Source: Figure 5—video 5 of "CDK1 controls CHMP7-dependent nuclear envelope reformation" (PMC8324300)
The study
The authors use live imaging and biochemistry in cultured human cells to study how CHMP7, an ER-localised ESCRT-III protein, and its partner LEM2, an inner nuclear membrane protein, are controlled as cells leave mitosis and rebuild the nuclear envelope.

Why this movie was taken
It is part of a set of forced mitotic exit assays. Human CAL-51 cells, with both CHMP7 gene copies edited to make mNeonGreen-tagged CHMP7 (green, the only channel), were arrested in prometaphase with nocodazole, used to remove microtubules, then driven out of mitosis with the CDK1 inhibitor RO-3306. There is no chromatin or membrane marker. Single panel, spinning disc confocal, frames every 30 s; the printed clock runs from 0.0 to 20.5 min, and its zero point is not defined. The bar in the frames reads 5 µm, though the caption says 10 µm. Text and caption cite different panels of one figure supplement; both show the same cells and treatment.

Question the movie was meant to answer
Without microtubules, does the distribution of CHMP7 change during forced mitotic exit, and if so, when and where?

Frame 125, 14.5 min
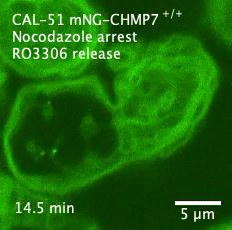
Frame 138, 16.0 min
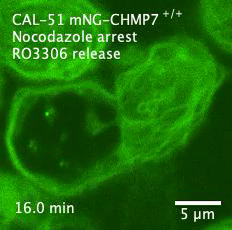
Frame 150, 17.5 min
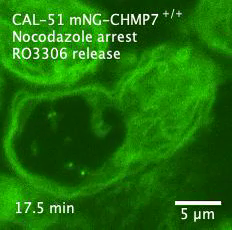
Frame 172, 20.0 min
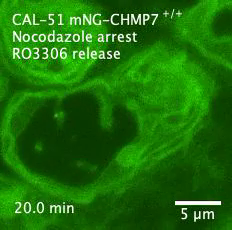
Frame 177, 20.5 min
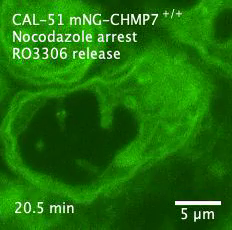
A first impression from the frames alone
Late CHMP7 foci sit at a narrow part of one invagination, while the wide open cleft has none. Seen: from 17.5 min the upper site is a side-by-side pair of foci. A faint strand runs from the pair out to the peripheral ER, and a soft tail extends deeper into the dark mass. The pair therefore lies partway along a narrow channel rather than at its blind end. The waist cleft, wider and plainly continuous with peripheral ER, carries no comparable focus. Known: ESCRT-III assembles on narrow membrane necks. Inference: CHMP7 retention may depend on neck width or curvature rather than on ER contact with chromatin, and the pair could be a narrow collar cut in section. This gives a geometric alternative to missing LEM2 for the focus-free cleft.

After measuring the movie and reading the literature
Late CHMP7 spots are not simply neck-bound
In one cell rebuilding its nucleus, a pair of spots of the membrane-remodelling protein CHMP7 lingered partway along a thin membrane strand while a wider cleft had no equally bright spot, but across the cell's membrane patches the narrowest ones had the fewest spots.

The claim needs channel width at focus-bearing and focus-free sites, absence from the cleft over time, and repetition. Width and timing came out largely against it, and the arrangement was not repeated in 5 other movies. Three-dimensional shape, LEM2 and unsealed holes cannot be tested here.

What is seen, in 1 cell: after CDK1 inhibition in nocodazole, CHMP7 makes a rim on chromatin, breaks into foci and fades as ER is sorted out of the forming nucleus. In 7 of 7 images from 17.5 to 20.5 min a pair of foci, 0.5-0.67 µm apart, remains on an upper ER strand at contrast over ten times noise. A strand leads outward and a tail inward. The wider cleft has no equal focus, and added test spots would nearly always have been found; it has one weak tip spot at 18.0 min.

The geometric reading is not supported. The strand is narrower than the cleft (0.75 against 1.3 µm), but the pair is at or beside its swelling. Among 51 readings of enclosed ER patches, foci occurred in 1 of 16 under 8 px wide, 16 of 23 at 8-12 px, and 2 of 12 wider. The last number fits the first reader's idea, the first does not; the readings repeat a few sites. Yeast Chm7 necks are ~45 nm, far below anything resolved here.

The cleft was once a broad closed pocket with foci, bright on its rim at 9.5 min and weak to 13.5 min, and lost them before opening. The upper site had foci from 7 min, before a strand was visible. In the STLC movie 1 of 3 cells had its last focus on a broad pocket's rim. Foci disappear one by one in 6 of 6 cells of the other CHMP7 movies.

The favoured account is uneven disassembly at old ER-chromatin contacts, about 50%. Against it, 4 of 4 other CAL-51 cells lost all but isolated foci within about 4-7 min of onset, while this cell kept them for 20, and the upper focus dimmed and returned. The long persistence is thus unexplained and seen once.

The paper prints this cell only to clock 10 min and in the passages read does not discuss channels or necks. Its nearest relatives are a threshold-size hypothesis for ESCRT-III at fenestrations and a persistent LEM-2 punctum in a worm mutant. What is left as new is one cell's late pair, cause unknown.

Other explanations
1. Geometry: CHMP7 held at unsealed narrow necks. FOR: focus-bearing strand is narrower than the cleft; only 2/12 of the widest patches had foci. AGAINST: 1/16 of patches under 8 px had foci; the pair is not at the narrowest point; peak separation is over ten times the ~45 nm yeast necks; rim foci on the wide pocket here and in fig5 video 1. An unresolved hole near the pair remains possible. 15%.
2. Missing LEM2 or other partner at the cleft. FOR: LEM2 is needed for CHMP7 recruitment. AGAINST: earlier pocket foci imply the partner was there then; no LEM2 in this movie. It could have been lost later. 10%.
3. Out-of-plane sampling or renewed assembly. FOR: dimming at 14-14.5 min and return; box signal fell from 8471 to 5333 as one focus became two. AGAINST: pair steady for 7 images. 25% as the main account.
4. Noise, compression or repeated frames: rejected for the pair.

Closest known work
PMC8324300 (opened; source, nearest): same cell and foci, earlier times; dissolution timing but no late geometry.
PMC6286407 (opened, passages): CHMP7 at membrane fenestrations; hypothesis that CC2D1B keeps CHMP7 away until gaps reach a threshold size. Same idea of size dependence; differs in normal exit and recruitment, not late retention.
PMC6461442 (opened, passages): activated yeast Chm7 at intranuclear fenestrated cisternae continuous with the envelope, near ~45 nm necks. Same link of CHMP7 with intranuclear membrane; differs in organism, mutant and scale.
PMC10668030 (opened, passages): worm LEM-2/CHMP-7 at a narrowing hole; LEM-2 punctum persists in a BAF mutant.
PMC12607486 (opened, keyword passages): no match.
PMC5069351 (not opened, abstract start only): CHMP7 N terminus engages membrane.
Left as new: only that one nocodazole cell keeps a pair of CHMP7 foci on an intranuclear ER strand about 20 min after onset. Seven of ten searches used; none returned this.

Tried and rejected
Saturation, repeated frames and noise for the pair: rejected. Hiding of a pair-strength focus by cleft ER: rejected in plane; weaker foci not excluded. Clean split of one focus into two: not claimed, since peak heights add up (79+87 against 178) but box signal falls by more than a third. Narrowness as predictor: failed in the patch test, whose readings are few sites repeated. First count in fig5 video 2 failed (threshold set too high by text in the window) and was redone with tighter windows. Main-movie counts of 1-4 foci from 14 to 20.5 min may include some ER texture and were used only with the images. Mixed evidence: the lower focus (82,172), at the chromatin edge on an oblique strand, outshone the pair at 17.5-19 min; the left site's focus sits on a patch with no visible channel.

